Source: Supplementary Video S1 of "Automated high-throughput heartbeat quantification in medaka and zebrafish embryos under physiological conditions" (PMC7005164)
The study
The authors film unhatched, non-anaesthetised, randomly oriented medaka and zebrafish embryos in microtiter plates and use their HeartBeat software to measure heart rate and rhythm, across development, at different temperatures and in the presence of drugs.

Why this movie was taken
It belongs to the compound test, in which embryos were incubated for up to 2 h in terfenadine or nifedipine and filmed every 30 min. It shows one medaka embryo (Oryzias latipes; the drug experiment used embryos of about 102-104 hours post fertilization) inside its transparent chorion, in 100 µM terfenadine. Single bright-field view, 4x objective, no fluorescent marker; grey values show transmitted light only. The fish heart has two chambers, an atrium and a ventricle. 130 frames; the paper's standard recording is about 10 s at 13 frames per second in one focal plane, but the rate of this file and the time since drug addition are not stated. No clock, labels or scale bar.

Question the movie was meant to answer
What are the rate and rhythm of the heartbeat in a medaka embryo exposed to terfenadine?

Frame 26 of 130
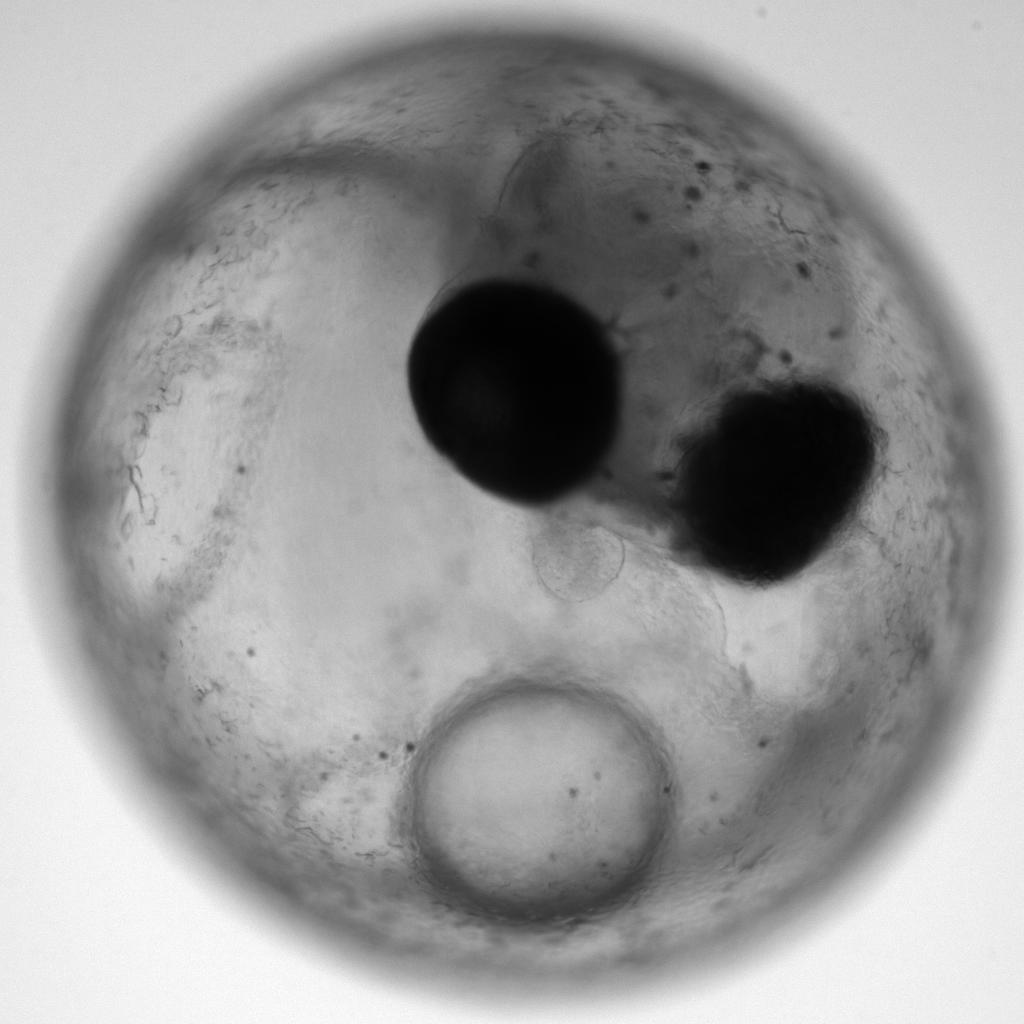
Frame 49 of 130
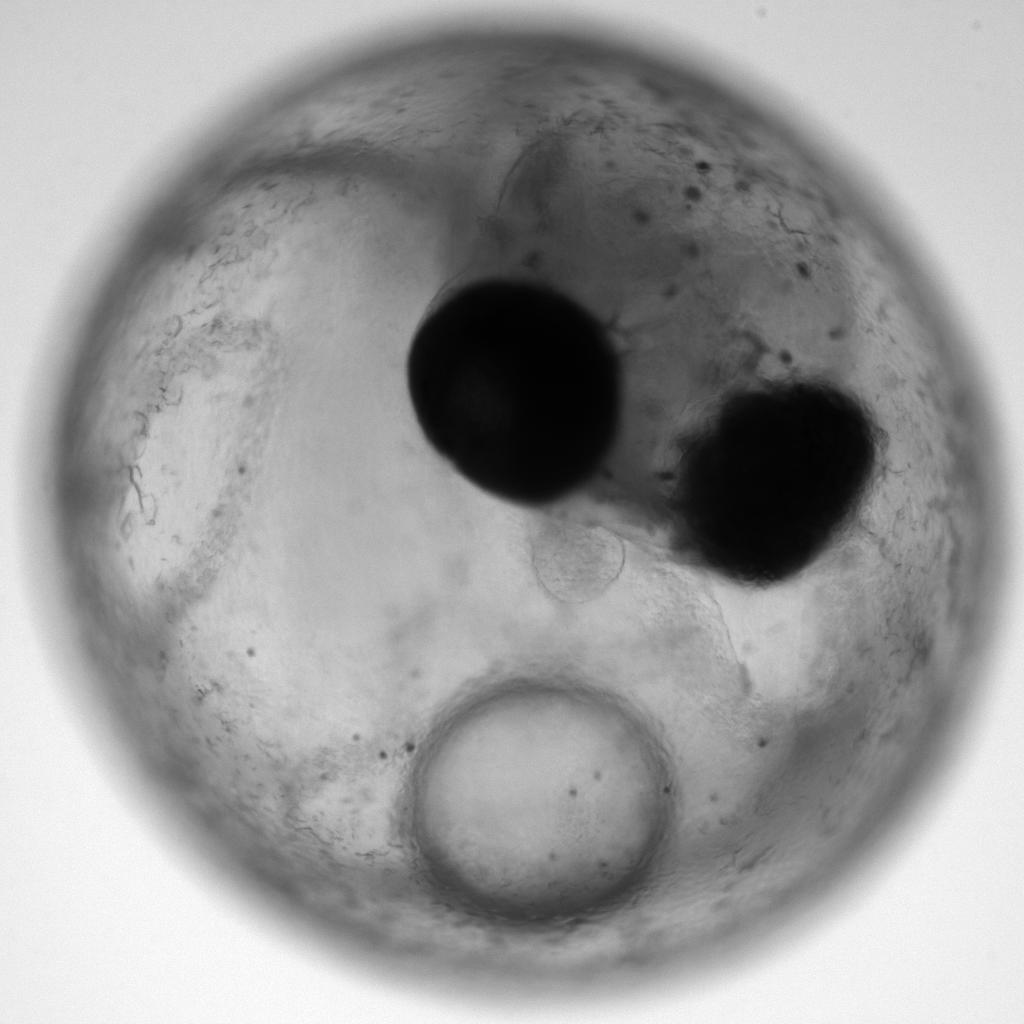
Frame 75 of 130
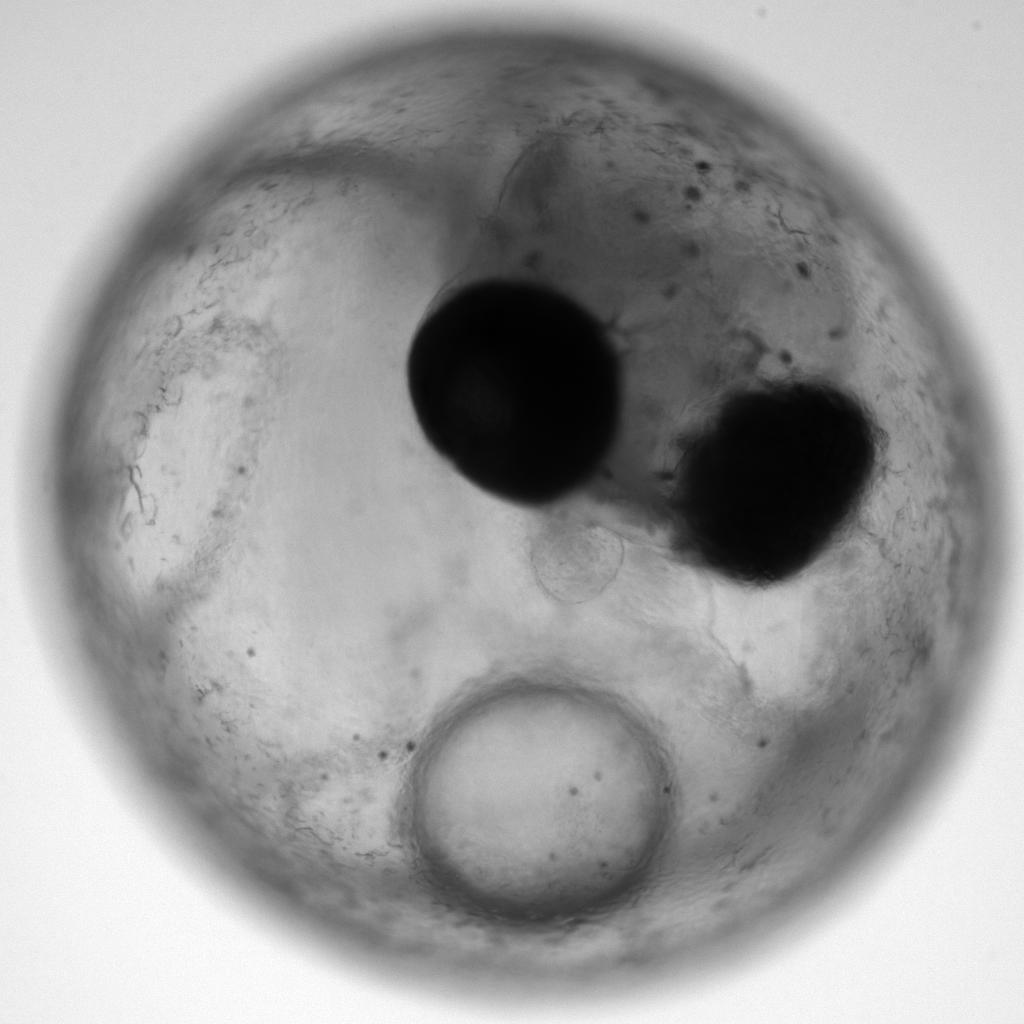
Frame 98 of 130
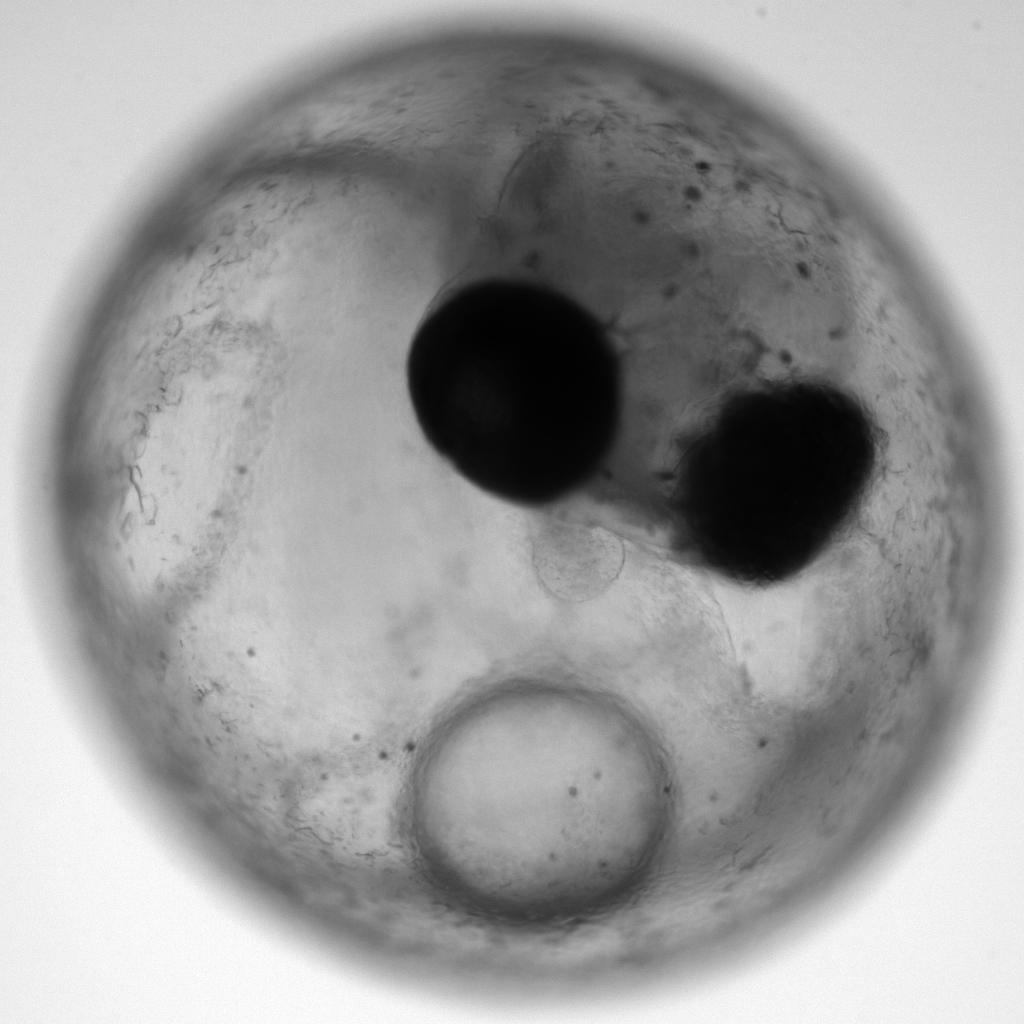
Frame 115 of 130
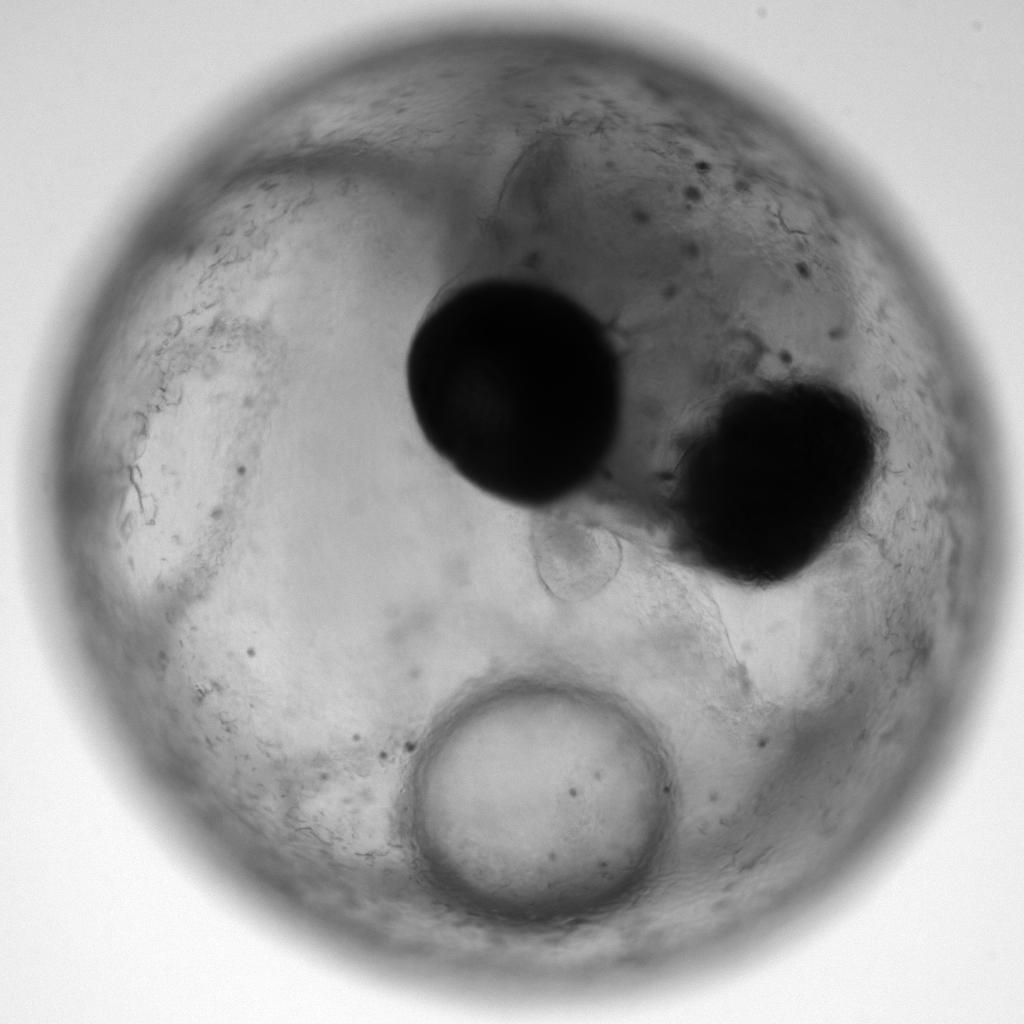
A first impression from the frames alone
The ventricle is mechanically slack when it should be electrically refractory. Seen: shortening ends about four frames after the fullest point. The next atrial stroke (9, 45, 69, 93, 117, 129) then widens the ventricle within about one frame, although no ejection follows in the cycles whose outcome is visible. Known: a prolonged action potential with continued calcium entry often prolongs contraction too. Inference: either refractoriness outlasts tension, through altered calcium handling or late repolarisation, or the ventricular muscle has recovered and the impulse dies in the atrioventricular canal. Terfenadine can also affect sodium and calcium channels, so the usual ERG explanation should not be taken as proven by the rhythm alone.

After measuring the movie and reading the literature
Blocked atrial beat partly refills the fish ventricle
In one terfenadine-treated medaka embryo, every second atrial beat fails to trigger the ventricle, yet in 11 of 11 such beats the ventricle swells with the atrial stroke; whether it was electrically unexcitable at that moment cannot be seen in this film.

What cannot be tested comes first. This is one bright-field film of one drug-treated embryo, without voltage, ECG, pacing or a control. It cannot show whether the ventricle was refractory, nor where the impulse stopped.

What is seen is clear. The heart beats in strict 2:1: the atrium strokes every 6.04 frames, the ventricle ejects every 12.08. I traced the visible ventricular wall in every frame. After ejection, which takes about four frames, the next atrial stroke gets no answer, yet the ventricle swells with it in 11 of 11 cycles. In the ten cycles seen in full, that stroke gives 44±3% of the visible area gain; the following, answered stroke gives the rest. No ejection follows the unanswered stroke in any of the ten. The first reader's observation is therefore confirmed.

The word 'slack' must be narrowed. The ventricle is still shrinking slightly until the stroke comes, and it begins to fill about 0.3 frame (roughly 23 ms at 13 fps) later than on answered strokes, although the atrium is not later. I infer that the stroke meets muscle finishing its relaxation, though the smaller chamber's geometry could also delay filling. By about one frame before a contraction would have been due, most of that filling is done. The impulse's own arrival time is unknown. The plateau then drifts down by about 4%, for which I have no explanation, and projected area is not volume.

The reader's two alternatives both survive. Prolonged repolarisation outlasting contraction is my preference (about 60%), resting on published zebrafish data with terfenadine and on the known mammalian state in which repolarisation outlasts contraction, not on this film. Conduction failure (about 30%) fits the film equally well; quinidine caused block in zebrafish of similar age.

The source paper reports the 2:1 block and cites this video. Its two drug figures show rates only, and the supplement's legend adds nothing on filling. The nearest paper, on zebrafish larvae after 24 h of terfenadine, says the ventricle 'remained contracted' in the missing beat. The paper's zebrafish Video S2 likewise shows no half-filled plateau, although a brief pause during shortening is unexplained and its atrium was not resolved. Species, age, dose and atrial rate all differ, and a slower atrium alone could let relaxation finish first.

Overall: a reproducible mechanical detail in one embryo, a modest contrast with zebrafish, and a mechanism left open.

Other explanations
1. Atrioventricular canal failure, or sodium/calcium-channel depression, with a recovered ventricle: about 30%. FOR: stretchable ventricle before the missed contraction was due; quinidine, used there as a sodium-channel blocker, gave 1:3 block in 90-102 hpf zebrafish (PMC4161048); terfenadine also blocks Na+ and L-type Ca2+ currents (PMC8533351). AGAINST: nothing in the film locates the block; hERG block is the standard reading, and PMC3620317 states no evidence for 2:1 block from other channels.
2. Excitation without visible contraction (mechanical alternans): 5-10%. FOR: no electrical record; upper ventricle hidden by the eye; a 4% downward drift. AGAINST: the drift is steady, with no twitch and recovery.
3. Elastic recoil as sole cause of the swelling: unlikely. Area falls until the stroke and swelling is locked to it in 11/11; recoil may contribute.
4. Image artefact: about 2%. Static eye edge in the supplied kymograph; wall overlays fit.

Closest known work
Nearest, opened: PMC8533351: zebrafish larvae, 10 µM terfenadine for 24 h, 2:1 block, raised end-diastolic volume. Same drug and rhythm. Differs: the ventricle 'remained contracted' during the missing beat, read as refractory; here it re-expands. Left as new: filling by the unanswered stroke (44% of visible area gain) in one medaka embryo, with its timing.
Others opened: PMC7844309, review, hERG block or mutation gives long action potentials and 2:1 block; no filling in passages read. PMC3620317, larval ECG, QT prolongation before or with 2:1 block. PMC3925185, breakdance 2:1 rhythm; no blocked-beat filling in passages read. PMC4161048, quinidine AV block, supports the conduction rival. PMC4139393, negative electromechanical window in mammals.
Not opened: PMC2811208 (search result), clinical contrast of refractoriness-based and true 2:1 block.

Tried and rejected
Folding at an optimised period locked on to exactly 12 frames (integer aliasing); replaced by ejection-timed folding. Atrial alternation: tested, not found. Partial beat after the unanswered stroke: sought on the tracked wall, only a steady drift. Video S2 brightness regions did not isolate the atrium. One script stopped on the truncated last cycle and was rerun. Searches for medaka electrophysiology, and for blocked-beat filling in fish, gave no close paper.

